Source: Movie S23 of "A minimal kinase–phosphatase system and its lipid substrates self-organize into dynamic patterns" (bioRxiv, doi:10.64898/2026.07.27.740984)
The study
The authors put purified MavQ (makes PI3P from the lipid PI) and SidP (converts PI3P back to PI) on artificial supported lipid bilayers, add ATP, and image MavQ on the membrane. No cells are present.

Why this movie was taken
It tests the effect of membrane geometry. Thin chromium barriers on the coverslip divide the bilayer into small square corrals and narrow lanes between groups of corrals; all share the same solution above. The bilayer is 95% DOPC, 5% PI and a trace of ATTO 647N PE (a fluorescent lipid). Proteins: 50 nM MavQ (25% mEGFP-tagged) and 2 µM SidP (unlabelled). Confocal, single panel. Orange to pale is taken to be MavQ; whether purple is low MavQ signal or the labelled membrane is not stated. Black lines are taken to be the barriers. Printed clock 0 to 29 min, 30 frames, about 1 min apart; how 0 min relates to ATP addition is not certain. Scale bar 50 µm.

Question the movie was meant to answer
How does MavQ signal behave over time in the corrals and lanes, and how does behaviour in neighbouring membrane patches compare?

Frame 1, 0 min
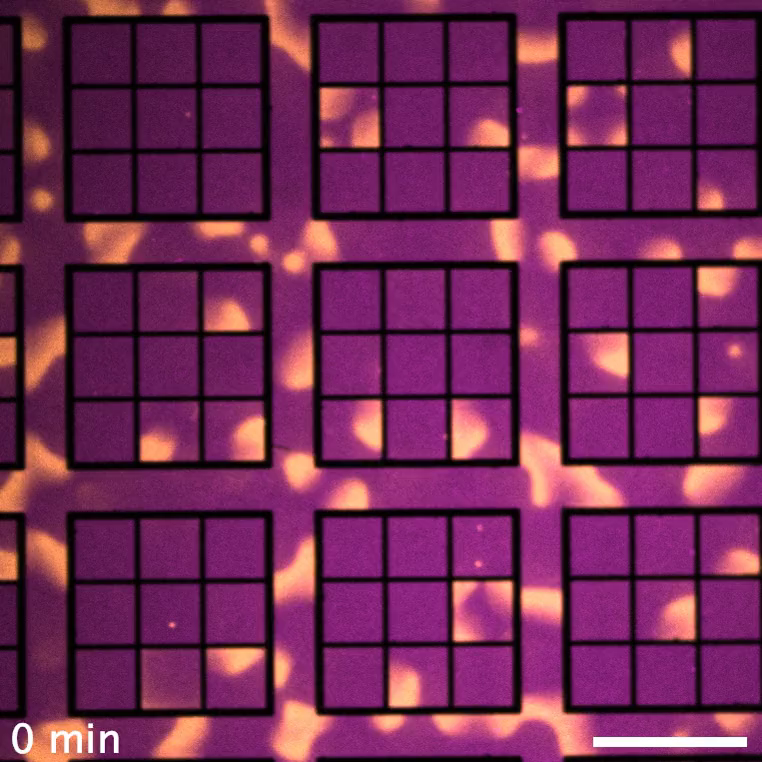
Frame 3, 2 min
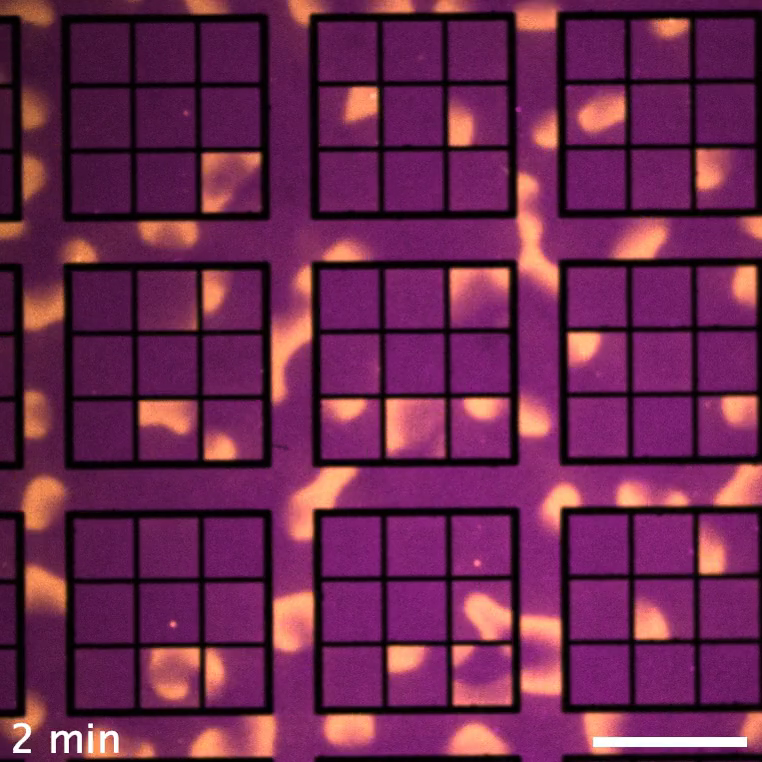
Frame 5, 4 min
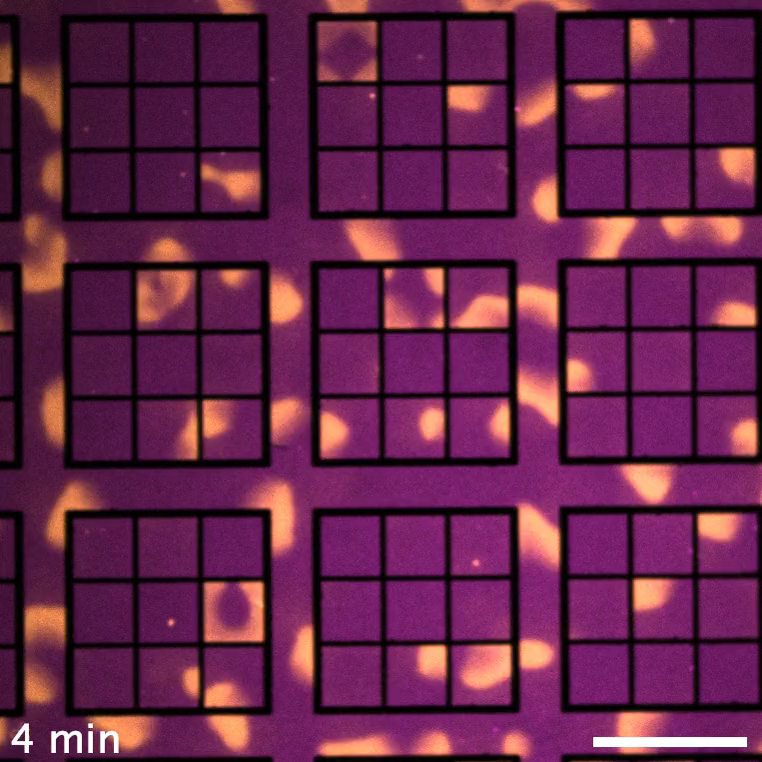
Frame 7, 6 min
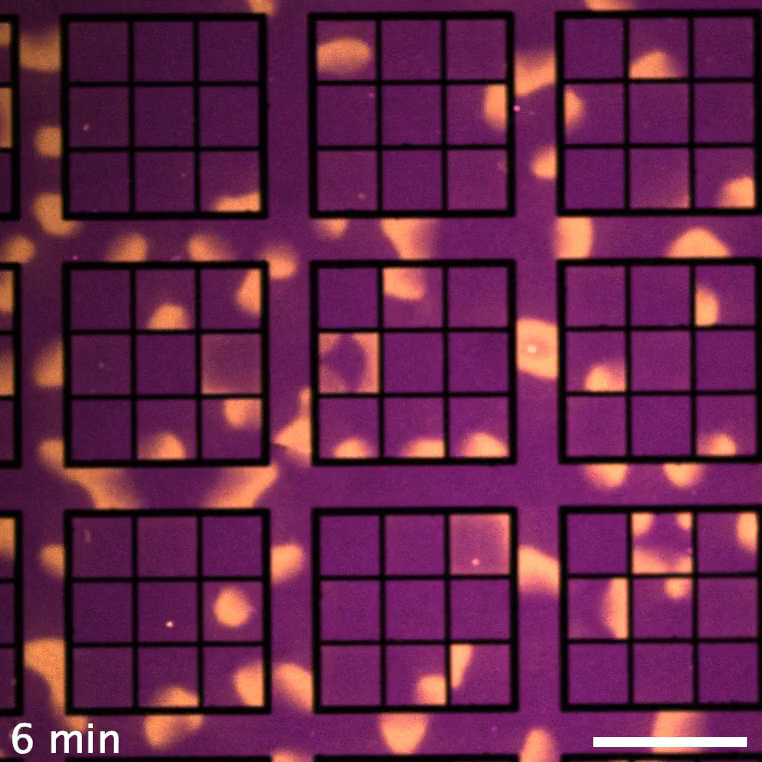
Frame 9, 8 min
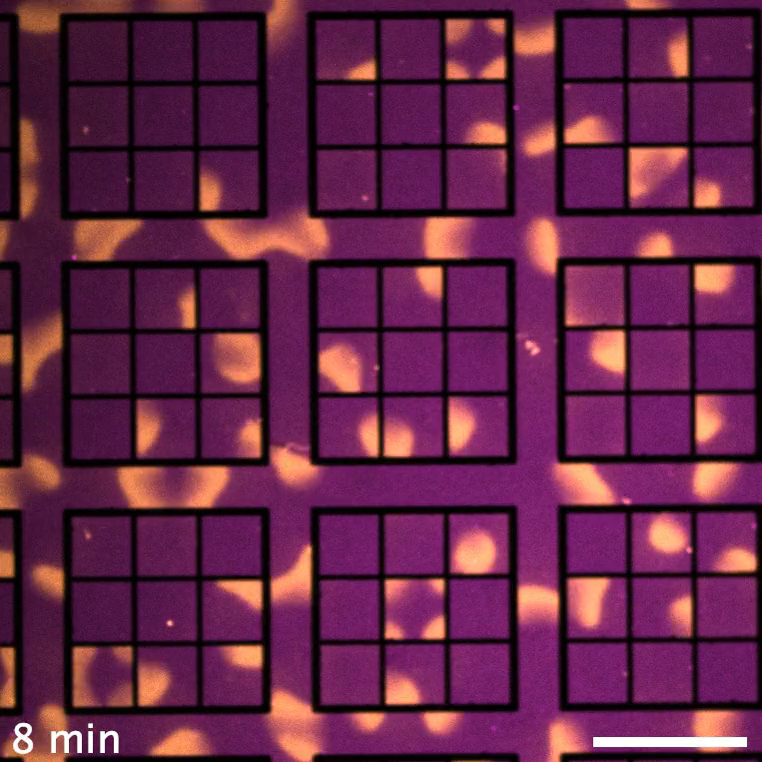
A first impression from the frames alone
Touching corrals tend to counter-rotate like meshed gears, with MavQ domains meeting across the barrier. Seen: by my counts, 20 of 29 rotor pairs sharing a thin barrier counter-rotate (about 15 expected if handedness were shuffled). Pairs across a wide lane show no clear bias. One pair faces across its barrier at 8, 16 and 24 min. Inference: barriers that should isolate the membranes still pass a weak, short-range signal. Its sign is informative. Competition for MavQ in the solution should push neighbouring domains apart, whereas face-to-face meeting suggests mutual support, for example MavQ rebinding across a thin barrier, or lipid leakage. The excess is modest, pairs share corrals and so are not independent, and similar periods alone can preserve an accidental mirror phase.

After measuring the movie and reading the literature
MavQ waves sense neighbours across thin barriers
In one recording of membrane squares walled off from each other, 24 of 34 neighbouring pairs of rotating enzyme patches turned opposite ways, and 34 of 45 quiet squares lit up within two minutes of a neighbour's patch touching the shared thin wall (26 expected), so squares the authors treat as independent appear to influence each other weakly.

First the limits. This is one recording; no other movie can repeat it, and the tests that would name the carrier (stirring, barrier width, lipid bleaching) cannot be run. What follows is a weak statistical influence, not locked gears.

The authors walled a MavQ-SidP membrane into small squares under one shared solution and concluded that neighbours show no coherence. The first reader saw touching corrals counter-rotate. I tracked all 81.

The gearing is there as a bias. Of 34 rotor pairs sharing a thin barrier, 24 counter-rotate, against 16.3±2.8 when handedness is shuffled (p 0.005). Pairs across a wide lane (8 of 18) or two corrals apart (7 of 15) show nothing. Twelve of 24 counter-rotating pairs lie within 60 degrees of facing, but only 3 of 10 co-rotating pairs do; overall, phase leans toward facing (p 0.005, or 0.028 under a stricter null). Rotors turn slightly slower at a wall when the neighbour is there too (18 of 27, p 0.032). Against this, total contact across barriers is not raised significantly, and the phase test on counter-rotating pairs alone gives p 0.11.

Similar periods can preserve an accidental phase, so I looked at one-way events: quiet corrals lighting up. In 34 of 45, a neighbour's MavQ had been on the shared wall in the previous two minutes; 26 are expected from quiet corrals in the same frames with as many neighbours (p 0.008). The same neighbours' far wall gives 25, with 23.5 expected. Near exceeds far in 29 events and falls below in 11, and on average in all nine groups. Two other nulls agree (p 0.0002; none of 2,000 permutations). This was not in the reader's note and is the stronger evidence. Only a minority of ignitions need the effect.

Optical bleed fails: a corral that stays quiet is slightly dimmer beside a bright wall. I infer protein, most simply MavQ, exchanged through solution above the chromium; cooperative binding would amplify a small surplus. Ignition as the neighbour's patch leaves fits release, yet the dimming suggests depletion too, so the reader's argument that facing rules out competition is too simple. Lipid leakage is not excluded.

The paper reports the opposite, from contours over four minutes; its Fig. 4H arrows even mark a mirror pair. In the model passages I read, bulk concentrations are given values, so it may be unable to show such coupling. MinDE is said there to couple across thin boundaries; I could not open that original. This is a known kind of coupling in a system claimed to lack it.

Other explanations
(1) Chance plus similar periods, about 10%. For: one movie, dependent pairs, total contact not raised, several tests tried, Rayleigh p 0.11, speed p only 0.032. Against: ignition holds under three different nulls and has a flat far-wall control.
(2) Lipid (PI/PI3P) leakage through imperfect chromium, about 20%. For: would give facing and short range. Against: patches stop at barriers and no wave is seen to cross; related corral work says lipids cannot cross (PMC8617498). Not excluded.
(3) Optical bleed or thresholding, under 3%. Quiet corrals are dimmer, not brighter, next to a bright wall; ignition lags contact.
(4) Competition for MavQ alone, about 10%. The dimming fits; facing, slowing at a shared wall and ignition do not, unless rebound after depletion is the trigger.
(5) Field-wide flow, gradient or illumination, under 5%. Same-clock relocation and wide-lane and diagonal pairs argue against it.
(6) Capture of SidP by the neighbour's patch: unlikely with 2 µM SidP against 50 nM MavQ (inference).

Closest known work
Nearest opened: PMC13483921 (the source preprint, opened by DOI), same data, claims no coherence between corrals, and states that MinDE waves couple across thin membrane boundaries through the bulk. That MinDE result (Schweizer et al. 2012 PNAS, its ref. 23) is the nearest known effect, but the original was NOT read: the id I tried is not in the open collection. Same kind of coupling, different system. PMC8617498 (opened in passages): lipid enzymes in chromium corrals with common bulk; no rotors or neighbour coupling in those passages. PMC5217063 (opened in passages): Min spirals in deliberately isolated chambers; no neighbour handedness found by keyword. PMC6803595 (Min review, passages): nothing on this. Eight searches found no counter-rotation or wall-linked ignition in a lipid kinase-phosphatase system. Left as new: a statistical sign of cross-barrier influence in MavQ-SidP, in the movie used to argue that there is none.

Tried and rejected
Against or null: total contact across barriers vs time shifts and relocation; Rayleigh test of counter-rotating phase, p 0.11, and co-rotating pairs near facing 3 of 10; diagonal checkerboard order; coupling across wide lanes; lane waves igniting outer corrals, weak and threshold-dependent; quiet corrals dimmer near a bright neighbour; newborn handedness opposite to the contacting neighbour in only 8 of 12; S22 wall test without power. Rejected rivals: optical bleed; ignition cascades (35 events left, p 0.0025) and early/late drift (both halves positive). One plotting script failed. Intensities come from a pseudo-coloured, compressed movie, so membrane dye and leakage could not be measured.

